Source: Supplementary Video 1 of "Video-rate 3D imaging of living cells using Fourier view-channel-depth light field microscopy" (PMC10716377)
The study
The authors build a Fourier light-field microscope, which records a 3D volume in one camera snapshot as three views of the same cell from different angles. They reconstruct 3D images with a two-stage neural network (F-VCD: denoising, then 3D reconstruction).

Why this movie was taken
To test the method in long, continuous, low-light imaging (about 0.22 mW) of a living cell. It appears to show a U2OS cell expressing Tomm20-EGFP, which labels the mitochondrial outer membrane; the labels do not name the marker. Left: raw captured views (grey), three main views of one cell, with white boxes marking the same region; scale bar 10 µm. Right: that region enlarged, reconstructed by conventional deconvolution (top, grey) and by F-VCD (bottom, blue display colour, not a second marker); scale bars 2 µm on the top right panel. The counter gives volume number (0 to 4961), not time; the text says about 4 min, a figure legend 3 min.

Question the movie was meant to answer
How do the raw signal, the two reconstructions and the labelled structures compare over prolonged imaging?

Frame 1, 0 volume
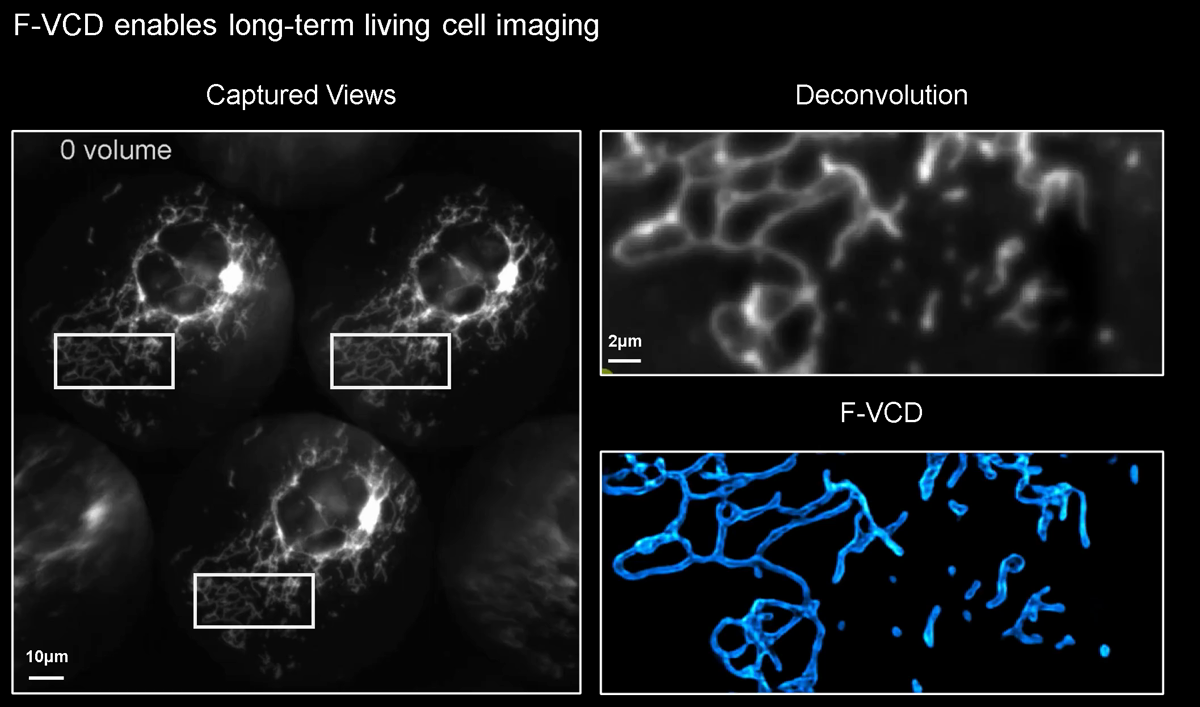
This cell keeps its mitochondria as a mixed population: a branched, partly looped network alongside separate short rods and dots, all spreading from a dense zone around the dark nucleus into the thin periphery. The label is probably Tomm20-EGFP, which marks a receptor of the outer-membrane protein import machinery, so the signal reports where the membrane is, not its potential or ATP output. In mammalian cells generally, mitofusins and OPA1 join tubules, Drp1 divides them, often at ER contacts, and motors pull them along microtubules.

The brightest mass, beside the nucleus, probably reflects crowded, stacked mitochondria, though locally high expression could contribute. In the enlarged peripheral region, tubules meet at three-way junctions and enclose loops, while the neighbouring cytoplasm holds isolated pieces. The tubules are slender rather than swollen, so there is no obvious light damage at the start; one frame cannot tell whether the fragments arose by fission. Both reconstructions show the main branches, but F-VCD draws thinner tubules with brighter edges, as an outer-membrane label predicts, though its training could also favour that look.

Thousands of exposures will now test whether EGFP bleaches and whether the network keeps remodelling or fragments and swells under light stress.

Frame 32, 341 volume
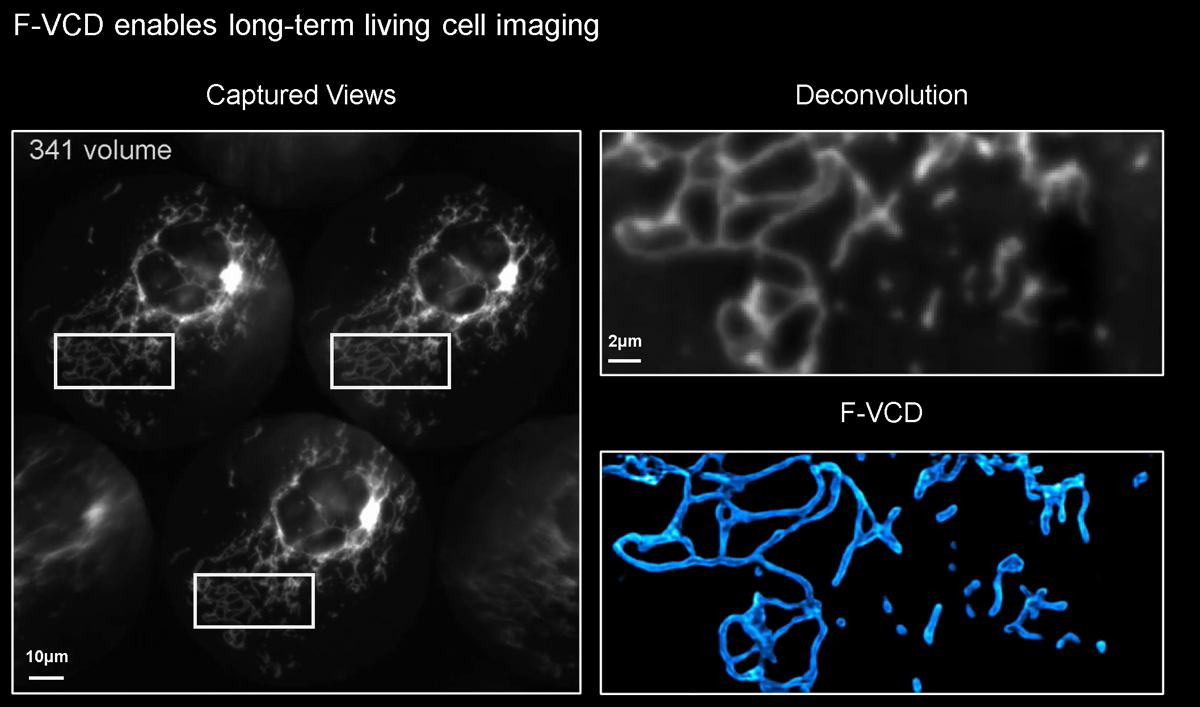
The peripheral network is bending and sliding its tubules while keeping most of its connections. This interval is about 12 to 16 s if volumes were evenly spaced over the 3 to 4 min recording. The main three-way junctions and the elongated loop persist, but tubules next to the arched branch shift into a smoother, closer-packed bend, and the looped cluster below changes shape as its small side ring opens out in the F-VCD view. Motor pulling along microtubules, or drag from moving ER, probably drives this. Fusion at the arch is possible, but tubules lying side by side would look similar.

The isolated rods and the hook-shaped mitochondrion barely travel, suggesting that they are tethered or simply not engaged in long-range transport. Extra dots in F-VCD are not good evidence of fission, because deconvolution already showed faint spots there. Deconvolved tubules look slightly dimmer, perhaps from early EGFP bleaching, yet they remain slender and connected, with no swelling or widespread fragmentation to suggest light stress.

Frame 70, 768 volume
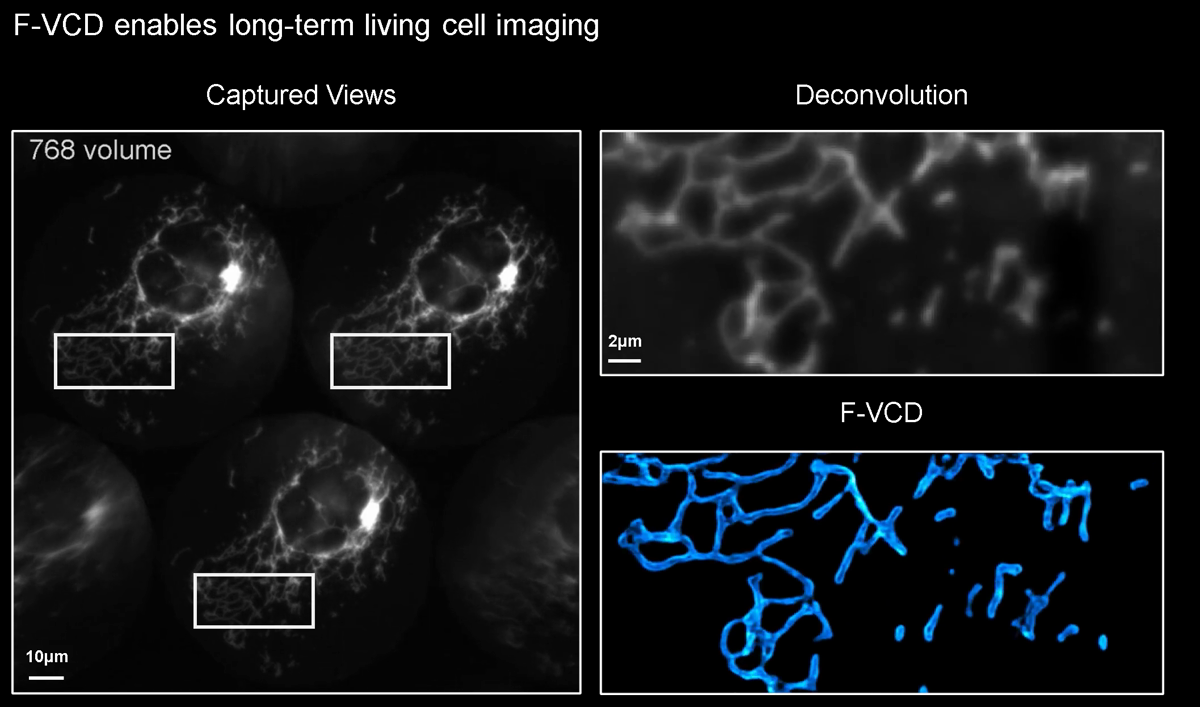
The network loses two connections, the first probably by fission. About halfway through this roughly 21 s interval, the diagonal tubule bridging the lower branch and the arch bends against its neighbour, thins and parts along its length. Both reconstructions show two facing stubs, one still on the lower branch and one on the arch, which argues against a tubule simply sliding off a contact. The study's companion video follows the same event and labels it fission, with thinning to a clear gap taking about half a second. In mammalian cells Drp1 constriction can cut a tubule like this, but Drp1 is not labelled here.

Shortly afterwards the outer wall of the looped cluster parts too, in both reconstructions, leaving a hanging arm facing a stub; release under tension would fit as well as fission. The cluster also extends an upward tip that meets a small bead, and the long side loop narrows to a shorter, blunter end.

Among the isolated mitochondria, two small spots beside the straight rod draw together and end as one, by fusion or unresolved contact. The hook becomes more angular and its branched neighbour changes its arms without travelling. Deconvolved signal keeps dimming, consistent with EGFP bleaching, yet tubules stay slender, so two local breaks look like ordinary remodelling rather than light-induced fragmentation.

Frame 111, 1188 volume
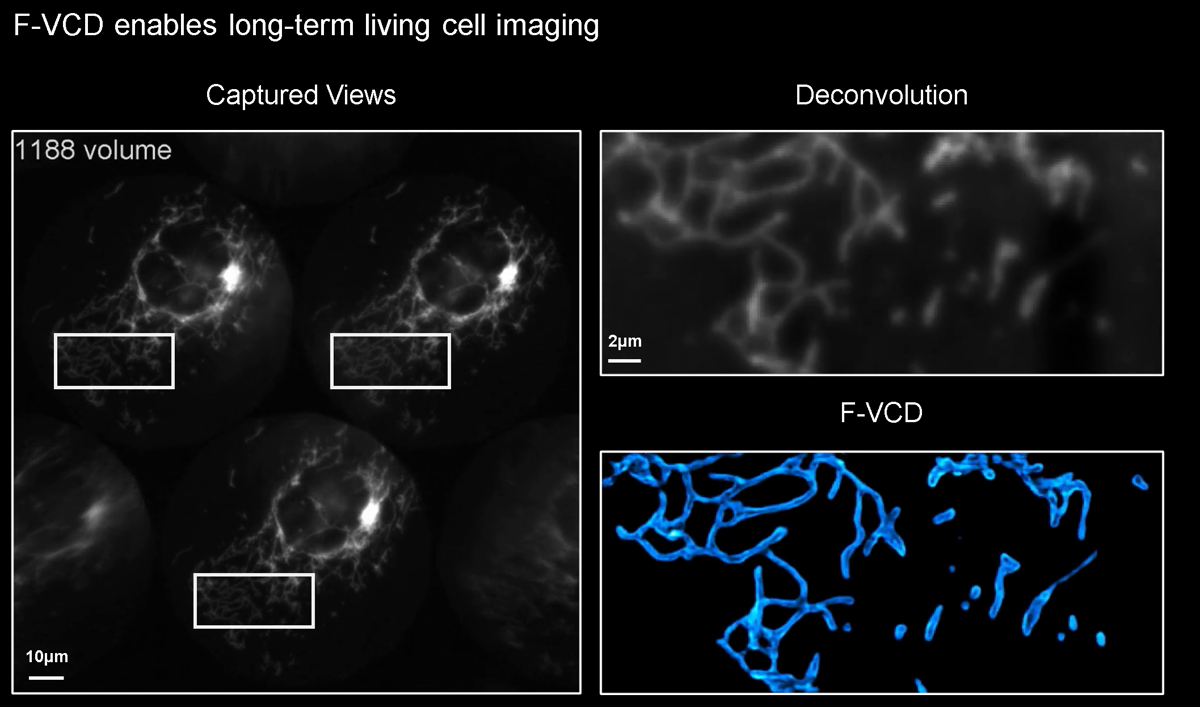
The cell is now reshaping both free mitochondria and network junctions over roughly 15 to 20 s. Early on, the branched isolated mitochondrion unfolds into a rod with a thin tail, while the hook straightens. In mammalian cells kinesin can draw thin tubules from mitochondria, so motor pulling is plausible, but the fine tail is clear mainly in F-VCD and only faint in deconvolution.

Within the network, the long arm of the X-shaped junction comes to branch from higher on the arch's stem, as though its attachment slid along the tubule. The tubules beside the arch now close into an oval, by fusion or unresolved overlap. Later, the looped cluster's ring becomes angular and its hanging branch swings outward into a fork, suggesting sideways tension from motors or ER contacts.

Deconvolved signal dims further, fitting continued bleaching, yet tubules stay slender and largely connected: remodelling continues without obvious light-induced fragmentation.

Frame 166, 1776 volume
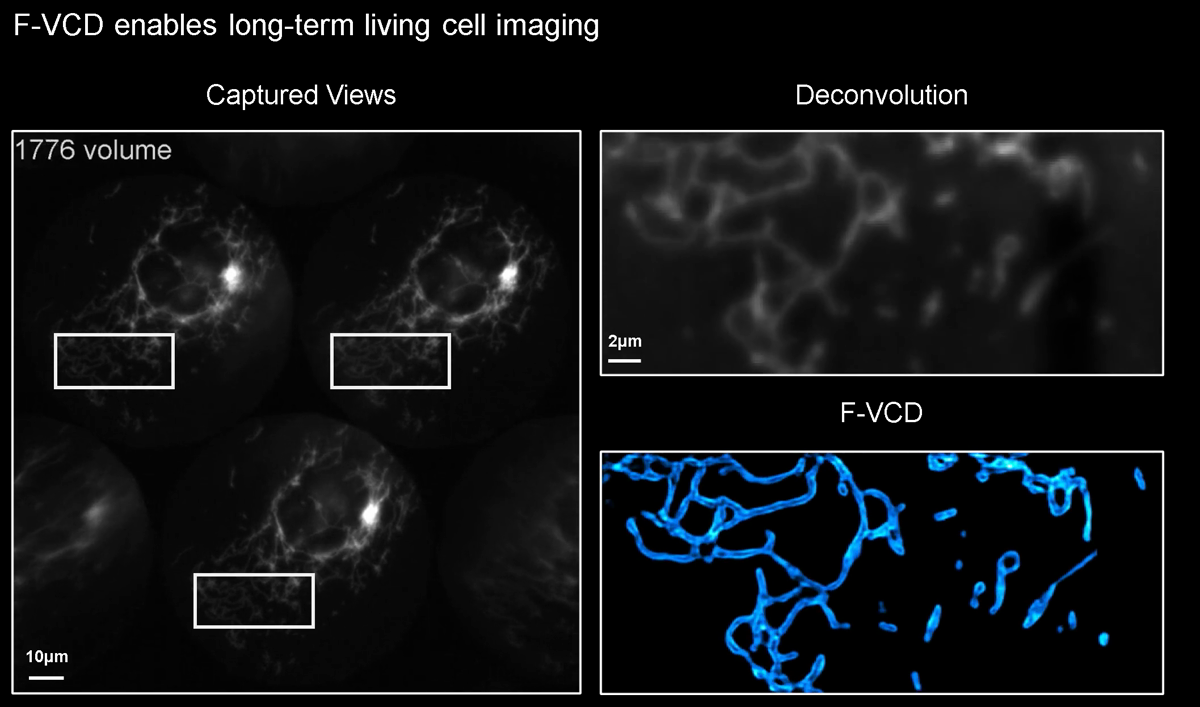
The network makes a real new connection while another of its loops comes apart, over roughly 29 s. The upper part of the arch's hanging arm bows beside the X-shaped junction and closes a ring. Then, past the middle of the interval, one prong of the looped cluster's fork swings up to meet the lengthening arm end to end. The strand appears within about half a second and stays for the rest of the interval, in both reconstructions. The study's companion video follows this event and labels it fusion, which at the outer membrane would need mitofusins. Without a test of content mixing, lasting tip-to-tip contact is not excluded.

Early in the interval the long side loop opens: its outer end lets go, leaving the lower branch with a long free end and a separate stub above it, so loss and gain of links roughly balance. The oval beside the arch also reopens at its inner end, so its previous closure was probably contact rather than stable fusion; its free tip later meets the neighbouring network, which has formed another small ring.

The free mitochondrion beside the tailed one curls its end into a loop without travelling. Deconvolved signal fades further, consistent with EGFP bleaching, but slender tubules and new links argue against general light-induced fragmentation.

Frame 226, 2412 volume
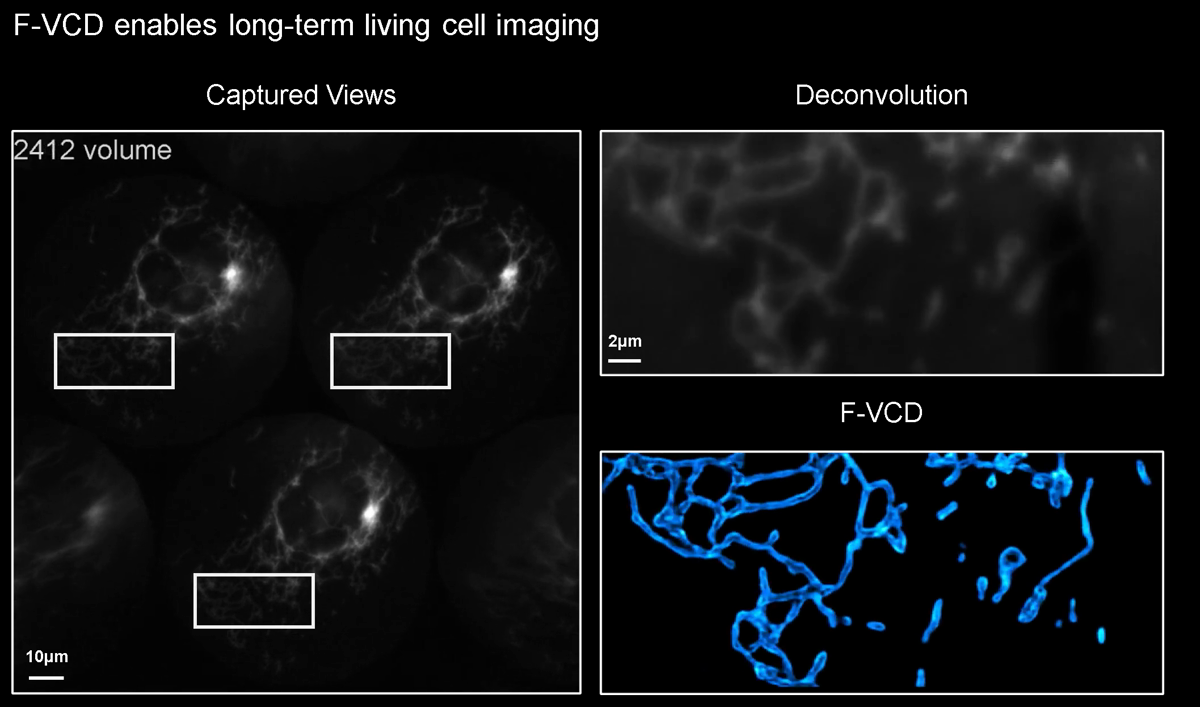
The mitochondria are exchanging partners over roughly 32 s. Early on, the tailed mitochondrion's tip lies so close to the tubule hanging from the neighbouring cluster that F-VCD joins and separates them from one moment to the next, which suggests touching ends rather than a settled link. About two thirds of the way through, the hanging segment lets go of its cluster and becomes a short free piece. Only at the end does it stay joined to the tail, so the order is release first, then apparent fusion, a fission-fusion pairing also found to be common in HeLa cells (PMC3359327). Deconvolution has a dark strip here and cannot test the joint, but the raw views show a faint bent line along the same course, so the strand itself is real.

The strand joining the oval-ringed and looped clusters persists throughout, strengthening the case for true fusion. Separately, the older link from the lower branch to the looped cluster shifts its upper attachment to the ladder of small rings late on, leaving the lower branch with a free end. At about the same time the oval beside the arch closes again in both reconstructions, showing that this site repeatedly makes and loses contact.

The looped cluster opens into a rounder ring, probably under changing tension. Deconvolved signal dims further, yet tubules remain slender: rewiring continues without obvious general fragmentation.

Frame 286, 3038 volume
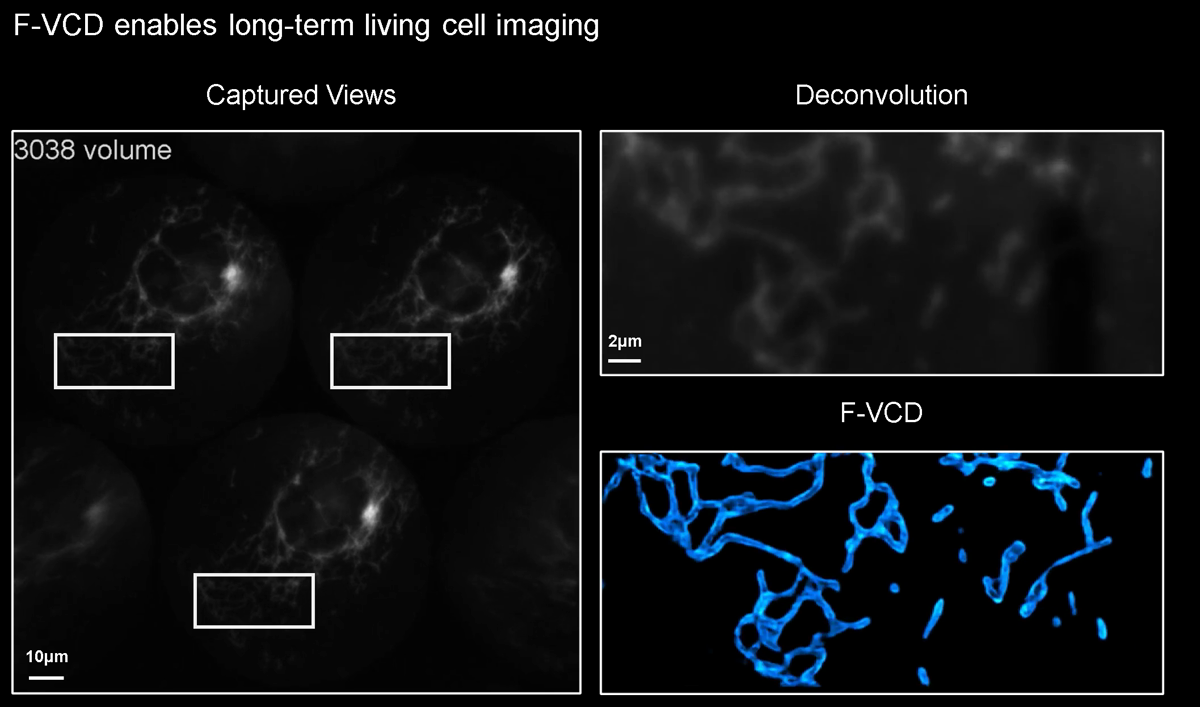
The network breaks one long link while restoring another, over roughly 31 s. The strand joining the oval-ringed and looped clusters first drops out briefly in F-VCD, then loses its lower attachment about three quarters of the way through, and its free end draws back. Drp1-driven fission would fit, but a contact pulled apart by tension would look similar. At about the same time, the looped cluster's hanging arm meets both the small neighbouring fragment and the stub on the facing side of its open wall. The cluster's large ring is thereby closed again, with the fragment now forming a sideways arm; both reconstructions show this, favouring real fusion. The older link survives, its upper end now meeting the lower branch as the ladder of rings is pulled into longer meshes.

The free mitochondria also make contacts. At the start, the lower end of the curled mitochondrion joins the spot beside it, and in both reconstructions the pair stays joined, so this is probably fusion. A tubule from the neighbouring cluster reaches down to the free rod, touches it for roughly 20 s and withdraws, leaving the rod behind, as in transient fusion or simple contact. The curled mitochondrion unrolls late, suggesting that its loop was self-contact.

The exchanged strand stays whole apart from brief dropouts and gains a side branch at its bend. Deconvolved signal remains weak, but nothing indicates general fragmentation or swelling.

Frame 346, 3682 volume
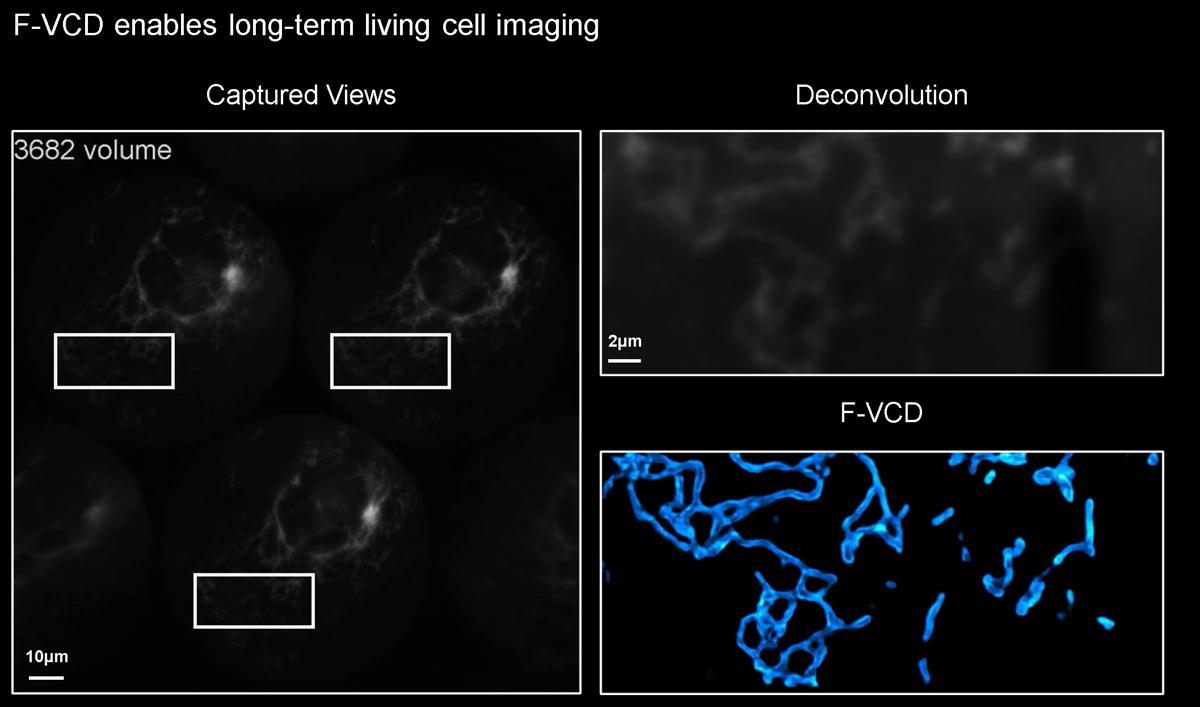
The mitochondrial network is opening one ring while forming others, over roughly 32 s. From about midway, the oval-ringed cluster loses its upper right side, leaving a triangular frame with a free-ended arm. F-VCD shows this clearly and deconvolution shows a fainter side, which fits another lost contact or Drp1-driven fission. Where the older link enters the looped cluster, the junction spreads into a small square ring that both reconstructions show, probably as overlapping tubules are pulled apart. Near the lower branch, the long meshes draw into compact rings. The looped cluster keeps its link, its closed outer wall and its sideways arm, supporting real connections there.

The exchanged strand draws its side branch back into the bend early on. Its thin lower part then breaks and reappears repeatedly in F-VCD. Deconvolution is dark along this strand, so these look more like a link near the detection limit as EGFP bleaches than repeated fission, and the shorter pieces in the neighbouring network deserve the same caution.

Late in the interval, F-VCD turned much of the network into patches for at most about half a second while the raw views and deconvolution held steady, and the tubules then returned; this was a reconstruction failure rather than mitochondrial collapse. No general swelling or fragmentation is evident.

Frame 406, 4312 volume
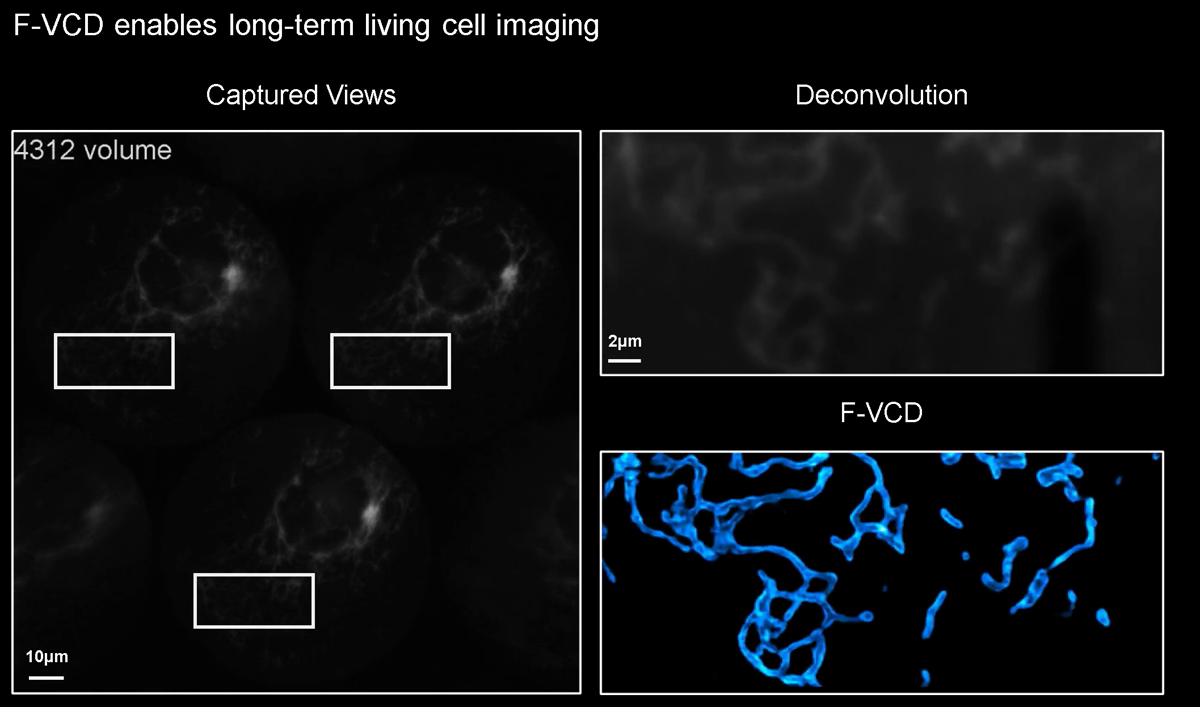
The looped cluster's outer wall becomes uncertain while the mitochondria otherwise rearrange mostly within existing connections, over roughly 32 s. Past the middle of the interval, F-VCD loses the stretch between the sideways arm and the lower ring, restores it briefly, loses it for longer and shows it again at the end. Deconvolution still has faint signal there, so the wall may be thinning or slipping rather than cut. The cluster keeps its link to the lower branch and its sideways arm while its inner meshes reshape.

Early on, an inner tubule above the lower branch's rings loses its upper attachment and persists as a free-ended stub in F-VCD, suggesting local fission or a released contact. The rings beneath it draw closer and later merge into a broad patch, probably tubules packed too tightly to resolve. The triangular frame's lower foot swings outward.

The free rod beside that frame pivots through roughly a right angle without travelling far, as if loosely tethered or nudged by nearby cytoskeleton or ER. F-VCD drops and regains the spot joined to the hook-shaped mitochondrion early on, and it also redraws the exchanged strand's lower link, so single gaps are weak evidence of fission.

Deconvolution now barely lifts tubules above background as EGFP probably continues to bleach, but the broad network remains, without obvious swelling or general fragmentation.

